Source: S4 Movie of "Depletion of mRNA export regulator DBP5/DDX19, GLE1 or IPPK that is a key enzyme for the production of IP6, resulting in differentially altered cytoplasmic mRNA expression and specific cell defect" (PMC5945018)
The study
The authors use siRNA in cultured human cells to knock down one of three factors involved in messenger RNA export from the nucleus: DBP5, GLE1, or IPPK (the enzyme that makes inositol hexakisphosphate, IP6). They then examine messenger RNA in the cytoplasm and the behaviour of the cells, including the cell cycle.

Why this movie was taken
It is the control for live imaging of mitosis in U2OS cells, to be compared with movies of cells treated with GLE1 siRNA. The cell stably expresses H2B-GFP, a fluorescent histone that marks the chromosomes (bright on a dark background), and was transfected with control siRNA. Single panel, 77 by 77 pixels, 9 frames. Cells in this experiment were observed 40–57 h after transfection. One second of playback corresponds to 120 min; the interval between frames is not stated for this movie, and no clock or scale bar is seen in the frames supplied.

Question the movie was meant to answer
How do the chromosomes of a control U2OS cell look and behave over time around mitosis, and how long does this take?

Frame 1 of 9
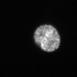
The chromosomes of this U2OS cell, an osteosarcoma line, are still packed inside an intact nucleus, so it is in interphase or at most just entering prophase. H2B-GFP is built into nucleosomes, so the signal reports where DNA is and how tightly it is packed. It fills a broad, sharply bounded territory with uneven texture: denser patches and ridges, probably heterochromatin or early condensation, lie among dimmer areas, some of which may be nucleoli that exclude chromatin. No separate chromosome arms or metaphase plate can be seen. A notch on one side, continuing inward as dense ridges, suggests a lobed or folded nucleus, though two overlapping lobes would look similar.

As a cell enters mitosis, CDK1–cyclin B activity and condensin compact the chromatin, the nuclear envelope breaks down, spindle microtubules align the chromosomes, and cohesin cleavage lets sister chromatids separate. Timely progress depends on newly made proteins, and so on exported mRNA. At the cytoplasmic face of the nuclear pore, GLE1 with IP6 activates the helicase DBP5, which remodels mRNA–protein complexes as they emerge. Control siRNA should leave this pathway working, so this cell provides the baseline course and duration of mitosis against which GLE1-depleted cells are judged.

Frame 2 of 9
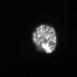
The cell has entered prophase: its chromatin is condensing from a fairly even mass into thicker strands and clumps. Because H2B-GFP stays on the DNA, the coarser pattern reports the same histones being gathered into denser threads, presumably by condensin under CDK1–cyclin B control. The spaces between strands have dimmed but are far from empty, keeping about two thirds of the typical nuclear signal, so condensation is probably still incomplete, although overlapping and blurred chromatin would also fill them. Many clumps lie at the nuclear periphery, where prophase chromosomes commonly remain attached to the envelope.

The chromatin still fills a rounded territory, only slightly smaller than before. That fits an envelope that is intact or only just breaking down, though it is not labelled here. No metaphase plate has formed.

One very dense mass has appeared beside the former notch. It is probably chromatin stacked in depth, as the folded nucleus deforms or the cell rounds up, or chromosomes starting to be gathered by microtubules if the envelope has opened there. This frame alone cannot separate these.

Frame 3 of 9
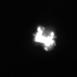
The cell has moved into prometaphase: the rounded nuclear territory is gone, and most chromosomes have been drawn into one dense, irregular band. Chromosomes could hardly regroup like this inside an intact nucleus, so the envelope has almost certainly broken down and let spindle microtubules reach the kinetochores. Dynein, CENP-E and chromokinesins typically drive this gathering, though neither spindle nor motors are labelled here.

Congression is incomplete. Chromosomes or their arms project from both ends of the band, and one knob of chromatin bulges beyond its face, still joined to it by dimmer signal; it is probably a chromosome not yet aligned, or a protruding arm. The band curves around a dimmer hollow, which could be an early-prometaphase ring or rosette, a typical arrangement of chromosomes at this stage [PMC5832872], with the haze being chromatin out of focus. In cells generally, kinetochores still lacking attachment keep the spindle checkpoint on, holding back APC/C and anaphase; no sister separation is visible. Signal saturation hides individual chromosomes within the band, and the earlier dense mass can no longer be distinguished.

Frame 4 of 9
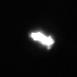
The cell has nearly finished congression: its chromosomes now form one compact, elongated bar, a late prometaphase or early metaphase plate seen roughly edge-on. The arms that flanked the hollow have been drawn into the bar and the hollow is gone, which supports reading the earlier horseshoe as a passing stage of spindle assembly. Sister kinetochores probably now bind microtubules from opposite poles, with kinetochore pulling and chromokinesin pushing on the arms holding chromosomes near the equator. The spindle, unlabelled, should lie across the bar's long axis.

Alignment looks imperfect at one end, where a short, dimmer projection extends from one face and a knob from the other. The projection lies near the knob that bulged from the band in the previous frame and could be that chromosome joining the plate, or just a protruding arm. Sisters have not separated, so anaphase has not begun. Whether the checkpoint is satisfied cannot be seen, because H2B-GFP does not report attachment and saturation hides the plate's interior.

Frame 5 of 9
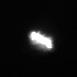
The cell is still holding its chromosomes at a metaphase plate. They remain in one bar of similar length and orientation, with no gap to show that sisters have parted. The dim projection and opposite knob at one end are no longer distinct, so the straggler has probably joined the plate, though a shift in focus could also hide it. Fine points on one face are probably chromosome arms, which often stick out while the kinetochores stay near the equator.

A broad, dim band of chromatin now lies along the other face. Probably the spindle has tilted or rocked, so that part of the disc-shaped plate lies out of focus. The start of anaphase, with one sister set moving out of the focal plane, is less likely because the main bar is not clearly thinner, but saturation means it cannot be excluded. If this is metaphase, APC/C probably has not yet triggered cohesin cleavage by separase.

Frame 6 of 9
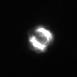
The cell has entered anaphase: its single plate has split into two dense, roughly parallel chromosome sets with a dimmer space between them. APC/C must have been activated, allowing separase to cut cohesin, so the spindle checkpoint has very probably been satisfied. The sets moved apart across the plate's long axis, supporting the spindle orientation inferred earlier. Shortening kinetochore fibres and midzone sliding probably both contribute. Congression was spread over several frames, but this split fits within one interval, as expected of a switch-like trigger.

One set bows toward its pole, with its ends trailing inward, probably because long peripheral arms lag behind their kinetochores. From one of these ends a brighter strand runs across to the other set along one side, and dim chromatin signal fills the rest of the space. The strand is probably trailing arms seen in line, though a chromatin bridge would look the same. The haze is probably arms and out-of-focus parts of two tilted discs; finer strands within it are too faint to trust.

The previous plate lay about midway between the present sets and had not thinned, so the dim band along its face was more probably a tilted plate than sisters already parting.

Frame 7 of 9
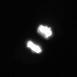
The cell has carried its sister chromosomes into late anaphase or early telophase: two compact masses now lie about one and a half times as far apart as before. Midzone microtubules sliding apart, cortical dynein pulling on the poles (anaphase B) and kinetochore-fibre shortening (anaphase A) could all contribute; without marked spindle poles their shares cannot be separated. One set moved about twice as far as the other, which could reflect drift or rotation of the whole cell as well as unequal pole movement.

The strand and haze between the sets are gone and the gap is dark, so they were probably trailing arms or a short-lived bridge that resolved, with some blur. No lagging chromosome is visible, although very thin DNA threads could escape detection. The trailing ends have been drawn in, as expected when anaphase chromosomes shorten and cluster before envelope reassembly.

One set remains a narrow bar while its sister looks broader and lobed, with a dimmer inner edge, probably because it is tilted. Decondensation is not evident, and cytokinesis cannot be judged without a membrane marker.

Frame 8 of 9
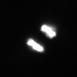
The cell has paused in moving its sister chromosomes apart within the imaged plane: the centres of the two sets, probably in early telophase, are no more than about 3% farther apart than before, after the large separation of the previous interval. Spindle elongation may be slowing, although separation along the viewing direction would be missed.

Instead, both sets have shifted in the same general direction, one nearly twice as far as the other, so the line joining them has turned by about eight degrees and they have slipped sideways relative to each other. The whole cell may be drifting or turning, or the daughters reshaping during cytokinesis, which cannot be seen here.

The broader, lobed set has narrowed and lengthened slightly, though it remains wider than its sister, and its dim edge has moved from the midzone side to the pole side. Such a quick reversal supports a tilted chromosome disc rocking, rather than chromatin spreading or unequal segregation.

The gap remains free of visible bridges or laggards. Both sets are still dense and sharply bounded, so clear decondensation has not begun. In human cells, BAF and membranes usually enclose the clustered chromosomes around this stage, but H2B-GFP does not show the envelope.

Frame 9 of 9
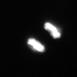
The cell is again moving its sister chromosomes apart: their centres are roughly 14% farther apart than before. Spindle elongation, or daughter cells pulling away from each other during cytokinesis, could drive this; neither is labelled. One set accounts for most of the movement, and the sideways offset has also grown, so reshaping or turning of the daughters probably contributes.

That set has lengthened and now bends, with one end hooked toward the midzone, while its sister looks somewhat thicker. Together they cover about a tenth more area. This could be very early chromatin expansion, but tilt or focus explains it equally well, and both sets remain dense and sharply edged, without the internal texture expected of decondensing chromatin. The cell is therefore probably in early telophase, before clear nuclear re-formation.

The control cell has aligned its chromosomes, kept a compact plate for about two frames, and separated two similar sets with no visible laggard or persistent bridge. Without a stated frame interval, the sequence is clear but its duration in minutes is not.

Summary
A dividing cell condenses its chromosomes, captures them with spindle microtubules and holds back anaphase until kinetochores are attached. APC/C then lets separase cut cohesin. H2B-GFP shows only the chromatin side of this; the spindle, envelope and membrane are inferred. No clock is shown and no interval is stated, so times are in frames.

The nucleus was intact in frame 1, and chromatin was condensing into strands by frame 2 (prophase). By frame 3 the nuclear territory was gone, so the envelope had almost certainly broken down, and chromosomes formed a curved band with one knob still bulging out of line. They made a compact plate in frames 4 and 5. Two sister sets were clearly apart in frame 6 and about one and a half times farther apart in frame 7. Their spacing hardly changed in frame 8, then grew by roughly 14% in frame 9, with both sets still dense. The movie ends around early telophase, before clear decondensation or nuclear re-formation. GLE1-dependent mRNA export presumably works here, but was not imaged.

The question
The movie answers this partly. The order of events is clear: condensation (frame 2), congression (frames 3–4), a compact plate (frames 4–5) and separation into two similar sets (frames 6–9), with no visible laggard or lasting bridge. Taking anaphase onset as between frames 5 and 6, envelope breakdown to anaphase lasted two to four intervals. Slight separation by frame 5 would shorten this but is unlikely, because the plate had not thinned and lay midway between the later sets. The duration in minutes cannot be obtained, because the playback scale does not give the frame interval. Mitotic exit is not covered. One control cell shows no normal range, and without the GLE1 siRNA movie it cannot show an effect of depletion.

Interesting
1. Chromosomes curved around a dimmer hollow in frame 3, then closed into a bar. This could be the ring or rosette typical of early prometaphase in other cells [PMC5832872]. I am moderately sure; a partly focused, uneven mass would look similar. Z-stacks with labelled tubulin and kinetochores would test it.

2. In frame 6 a brighter strand joined the sister sets along one side and dim signal filled the space between them; both were gone by frame 7. The strand could be trailing arms or a chromatin bridge that resolved. I am fairly sure of the strand, but unsure of its nature; finer strands are not reliable at this resolution. Faster, unsaturated imaging, with PICH staining for ultrafine bridges, could separate these.

3. Between frames 7 and 8 both sets shifted in the same general direction without moving apart, and between frames 8 and 9 mainly one set moved away. Over both intervals the line joining them turned by about 14 degrees and their sideways offset grew. The dividing cell may drift or turn as the daughters reshape, or the poles may move unequally. I am confident of the movement, but not its cause. Labelled membrane and spindle poles, tracked against neighbouring cells, would test it.

